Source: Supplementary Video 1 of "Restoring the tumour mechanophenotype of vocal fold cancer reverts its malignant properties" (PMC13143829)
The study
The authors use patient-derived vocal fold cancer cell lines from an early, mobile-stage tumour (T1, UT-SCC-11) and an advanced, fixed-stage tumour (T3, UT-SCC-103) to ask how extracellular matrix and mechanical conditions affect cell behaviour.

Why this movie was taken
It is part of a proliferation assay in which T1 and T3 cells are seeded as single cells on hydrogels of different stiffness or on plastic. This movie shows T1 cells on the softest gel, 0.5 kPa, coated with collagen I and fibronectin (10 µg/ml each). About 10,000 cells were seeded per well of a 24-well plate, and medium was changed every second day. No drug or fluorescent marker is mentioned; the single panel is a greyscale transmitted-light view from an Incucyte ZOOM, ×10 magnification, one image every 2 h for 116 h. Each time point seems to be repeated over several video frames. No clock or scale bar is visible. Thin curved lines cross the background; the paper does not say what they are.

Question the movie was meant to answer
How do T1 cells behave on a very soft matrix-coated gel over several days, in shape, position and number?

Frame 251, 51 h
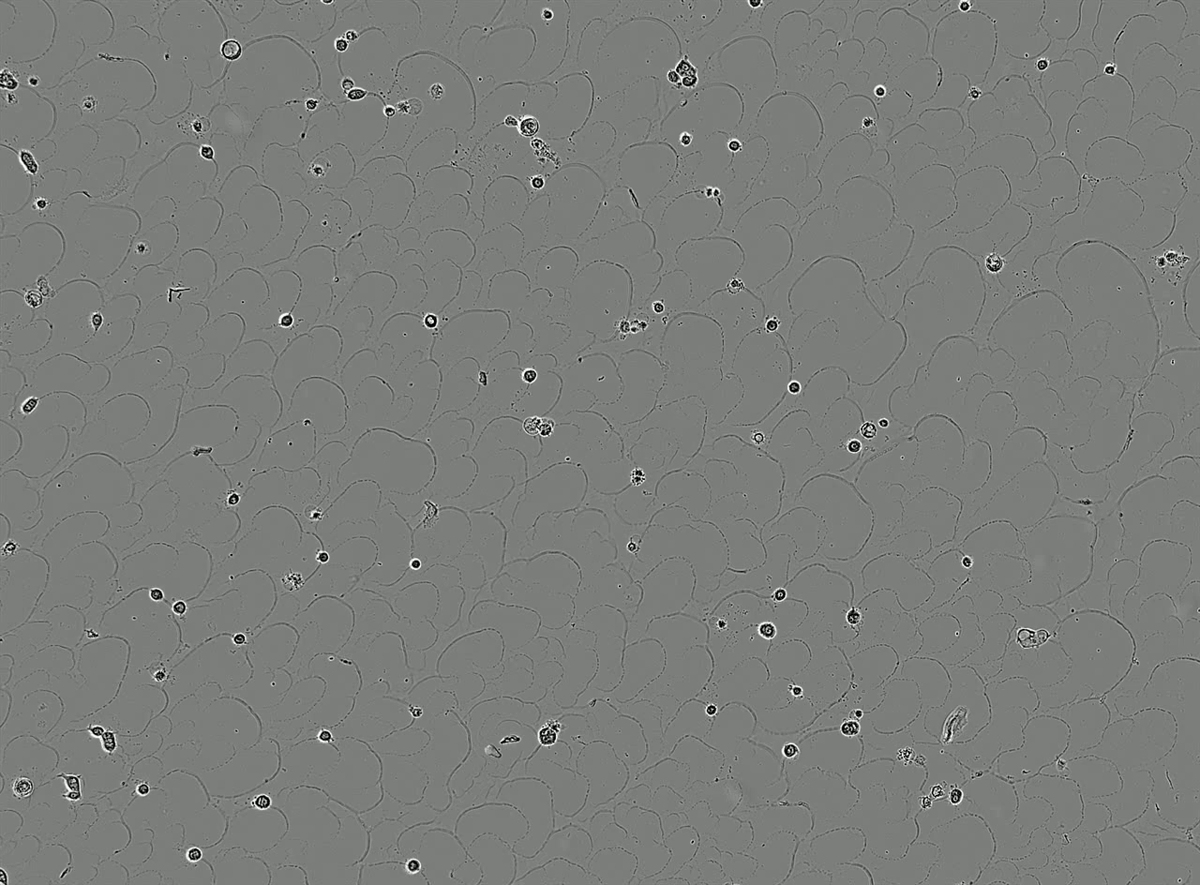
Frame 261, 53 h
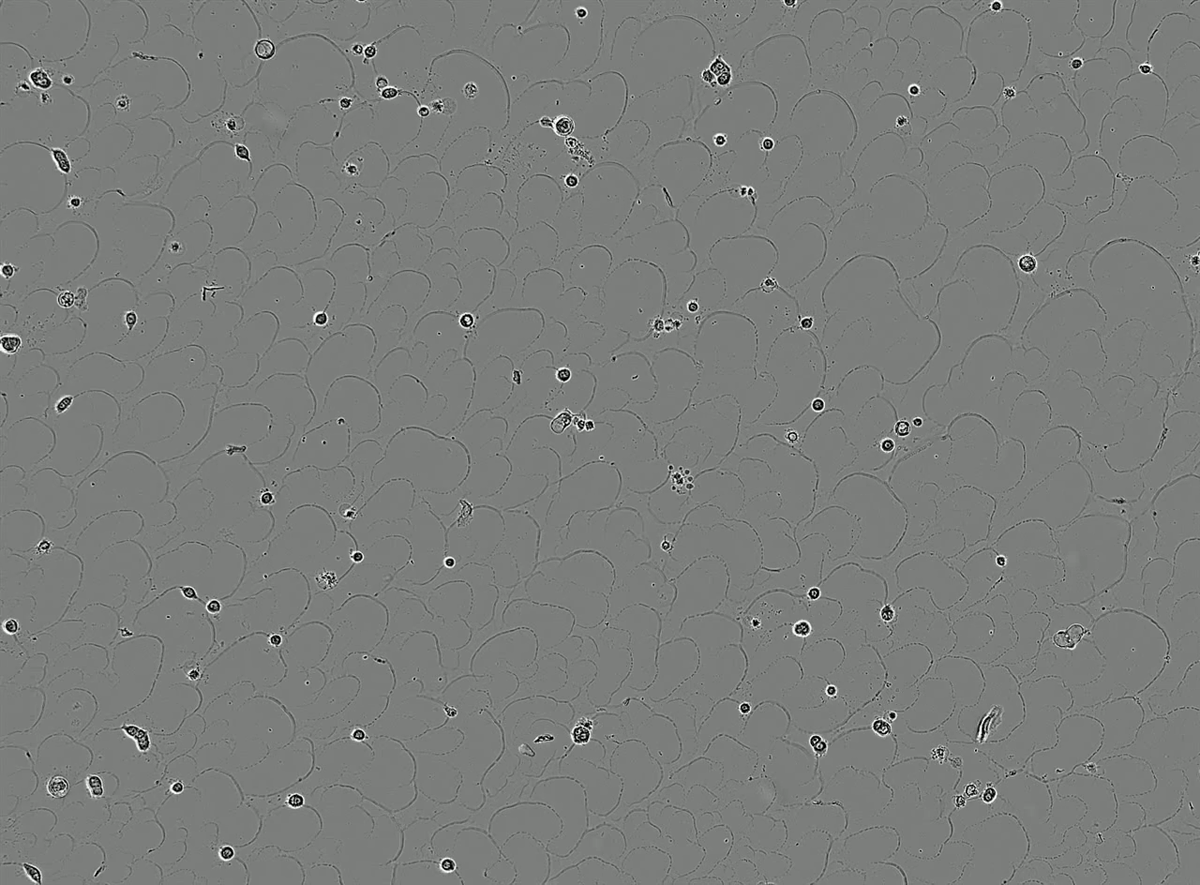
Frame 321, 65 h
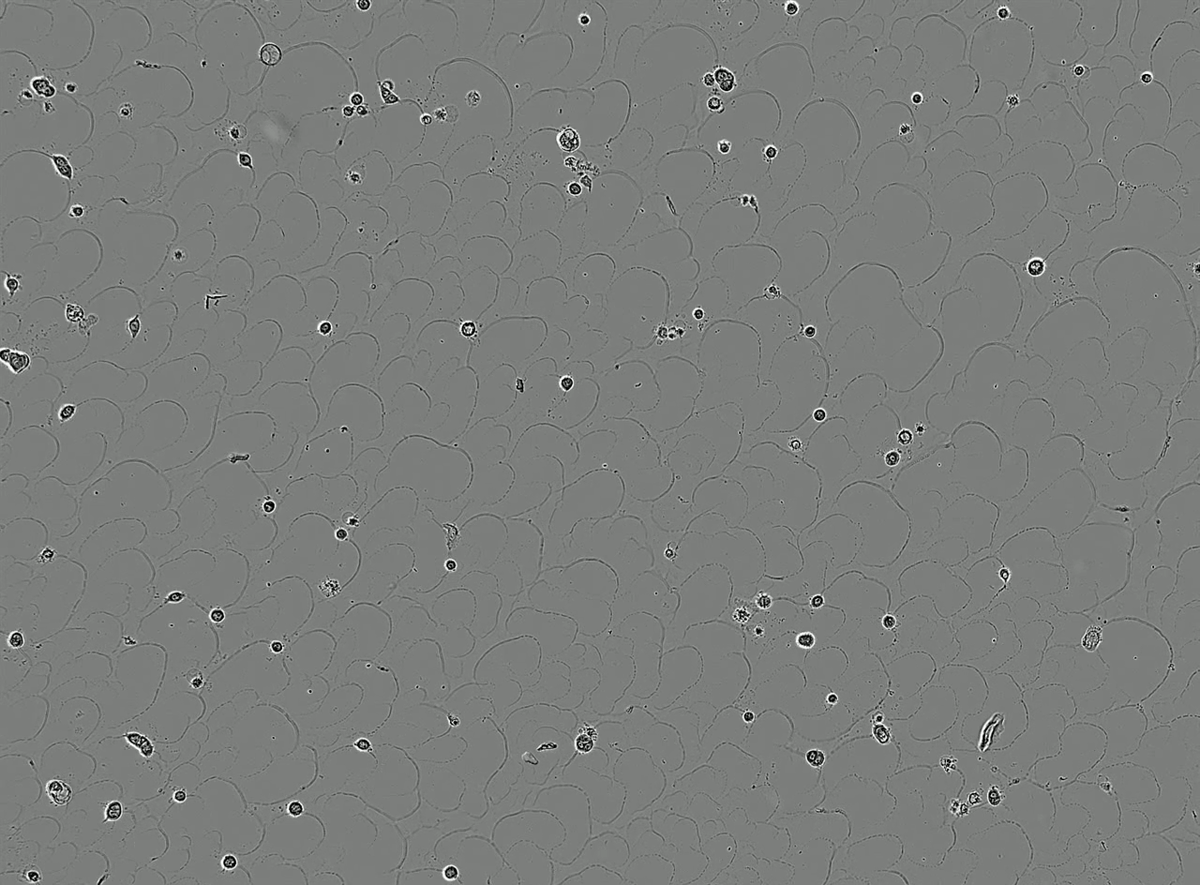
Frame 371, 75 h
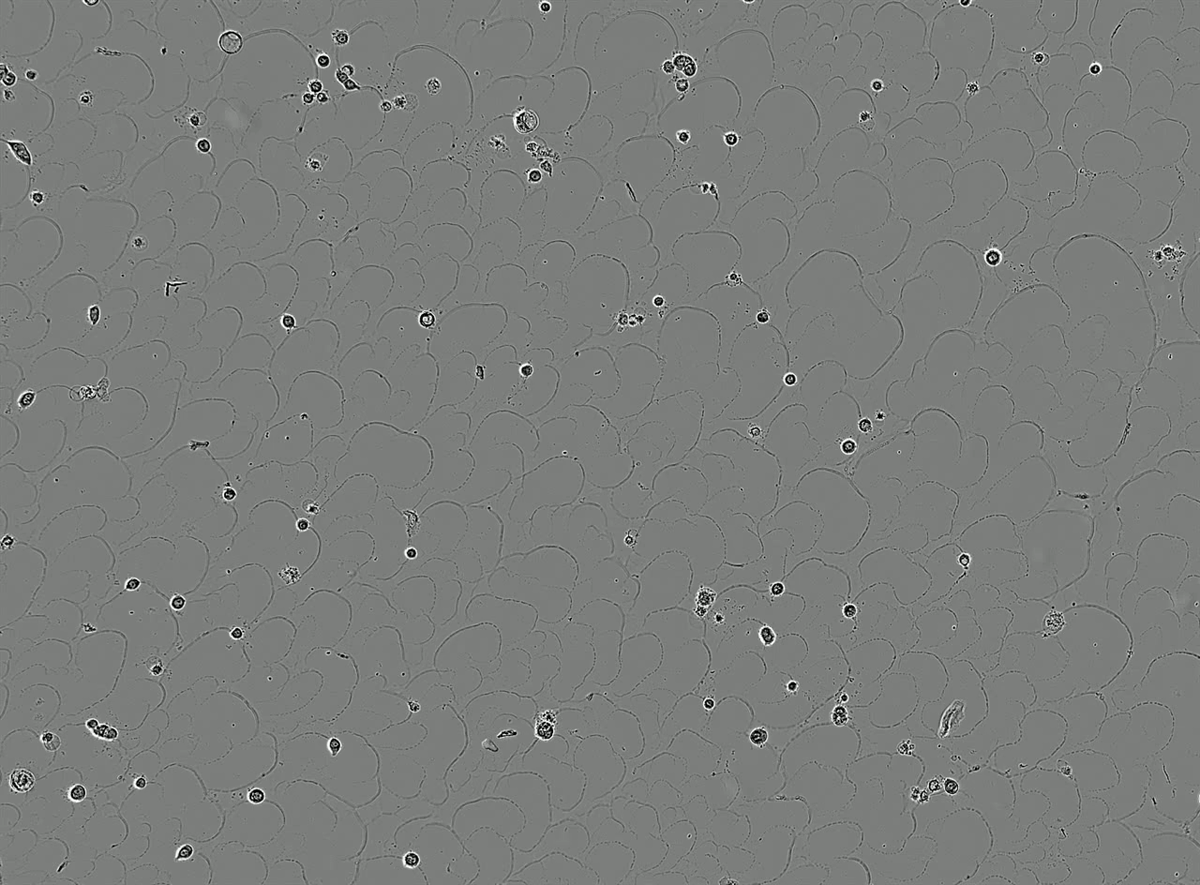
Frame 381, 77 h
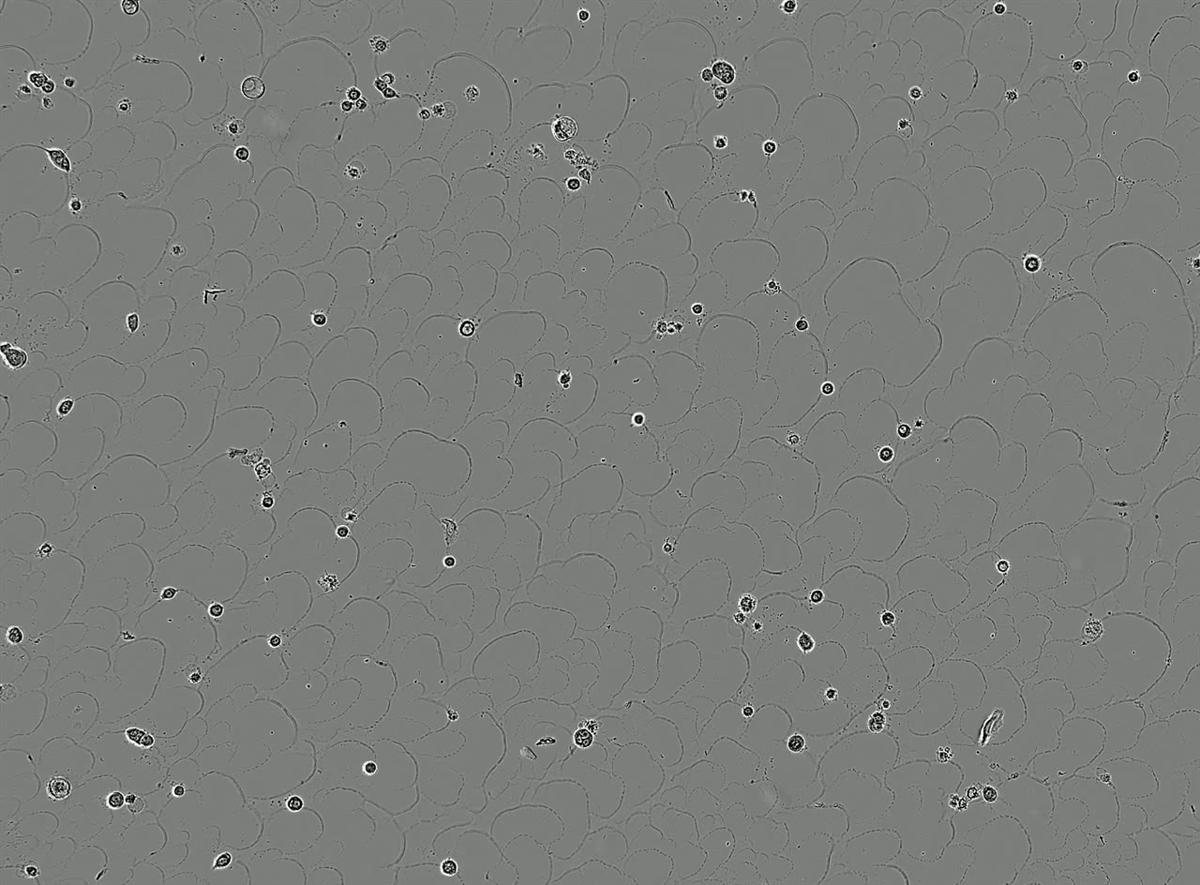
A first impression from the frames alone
Two separately arriving cells become one smooth round body that lasts to near the end: a cell-in-cell or fusion candidate. Seen: two round cells are separate at 43 h, touch by 45-46 h, and stay two-lobed from about 53 to 65 h. By 70 h there is one smooth round body, which keeps a single outline to about 113 h and is slightly oval at 116 h. Unlike other doublets, both cells are seen before contact, so this is not failed division. The notes stopped at the two-lobed stage. Established: loss of matrix adhesion can trigger entosis in epithelial cells. Inference: one cell may have entered or fused with the other. Vertical stacking, tight cadherin compaction, or death and loss of one partner would also fit.

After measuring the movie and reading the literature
Two separate cells merge into one round body
On a very soft gel, two vocal fold cancer cells that were first seen apart meet and round up into one smooth body about as large as both together, which is probably a tightly packed pair but could be one cell inside the other; this film cannot tell which.

What cannot be tested comes first: without membrane or nuclear labels or depth, this film cannot show what lies inside the merged body, and it cannot show that softness is the cause.

The event itself is real. One round cell stays put from at least 32 h. A second is seen apart at a single time point, 42 h, and by 44-46 h a doublet has replaced both. The link across these 2-h gaps is inferred. The pair is two-lobed until about 62 h, except at 50 h, when it looks like one cell of 232 pixels. From 68 h it has one outline of about 300-360 pixels until 106 h, then becomes larger and oval.

Neither partner seems to have been lost. Treated as spheres, the body holds 1.18 times the two starting cells (halos make this approximate). Solitary cells usually keep their size (median 1.06, n = 16), but one swelled without a partner to about 350 pixels, and in T1 cells on Matrigel one of a touching pair disappeared while the other doubled. Those two turned pale; the flagged body stayed dark and never shrank to single-cell size after 52 h.

I confirmed three mergers in four soft-gel films: two here and one in T3 cells on Matrigel. An automated search gave 38 candidates, of which two were real round mergers; it missed the flagged pair, so this is not a rate. None was found in the other two soft films.

The second pair in this film is round at 56-58 h, lobed again at 62-68 h, then round to the end. Such reversal suits a compact doublet, my preferred reading (about 55%). The T3 pair later shows a dark inner body in a bright crescent at 28-38 h, gone by 40-56 h, which resembles an entotic vacuole. Neither T1 body shows this. The flagged one has a ring-and-crescent interior, but plain single cells show rings, and a bright space can form in a solitary cell. Cell-in-cell therefore stays at about 27%, partner loss with swelling at 8%, fusion at 6%.

The paper uses the film for slow proliferation; keyword searches found no mention of engulfment or fusion. Extended Data Fig. 3c shows, undescribed, a ring-within-ring actin body in T3 cells on soft Matrigel. Entosis after matrix detachment, and cell-in-cell structures in head and neck cancer, are known. Only the setting is new. Two-colour cells with confocal stacks, starting with T3 on Matrigel, would decide.

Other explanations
Cell-in-cell (entosis-like), about 27%. FOR: loss of matrix attachment is a known trigger; crescent-plus-ring interior; 1 of 3 merged bodies (T3/Matrigel) shows an inner dark body in a bright crescent at 28-38 h, gone by 40-56 h, resembling an entotic vacuole. AGAINST: neither of the 2 T1 bodies shows a clear vacuole or a degrading inner body in about 45 h; rings occur in single cells. Bright spaces also arise in a solitary T1 cell with no partner, so a bright space is not proof of an inner cell, even in the T3 case.
Loss of one partner and swelling of the other, about 8%. FOR: it happens here: in T1/Matrigel one of a touching pair is gone by 16 h and the other swells from 194 to 391 px by 38 h, and the solitary cell above doubles. AGAINST: those two turn pale; the flagged body stays dark and never falls to single-cell size between 52 and 70 h (298-350 px), at 2-h sampling.
Membrane fusion, about 6%. FOR: smooth outline, size kept. AGAINST: nothing specific; no membrane or nuclear marker.
Stacking throughout, about 2%. The 50 h view shows it may occur briefly (rotation is an inference); a lasting stack should project near single-cell size.
Mistaken identity across the 42-46 h gaps, about 2%.

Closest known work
Nearest opened: PMC9102690, review of entosis. Same: epithelial cancer cells off the matrix, one entering another, inner cell able to survive for hours or escape; it cites cell-in-cell structures as an outcome marker in head and neck squamous carcinoma. Differs: inner cells are identified directly there, and the conditions are suspension or ordinary adherent culture.
PMC12524069 (opened): entosis in BxPC3 and MCF7 with differently stained populations; detachment and E-cadherin contact start it. It has the labelled test that this film lacks.
PMC7026421 (not opened; listing): Rho-ROCK in entotic death.
PMC7001941 (not opened; abstract): cell aggregation on low-adhesion hydrogel; nearest for compaction.
What is left as new: only the setting, time-lapse of pairs of vocal fold cancer cells on a 0.5 kPa gel. Two searches aimed at soft substrates and entosis returned no match, which is a limited title/abstract search.

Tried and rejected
First automated search: duplicates and debris, output cut off; replaced by a check. T1/Matrigel candidate (544,800): false, a passing dead cell. T1/Matrigel pair (1037,687): one cell leaves or is lost and the other swells and pales. Ring as proof of an inner cell: rejected. Pair (798,624): starts from already joined cells, so failed division is possible. Pair (296,805): identity unclear. A three-cell chain stayed elongated from 20 to 78 h. A T3 pair at (1168,718) stayed two-lobed for about 20 h.

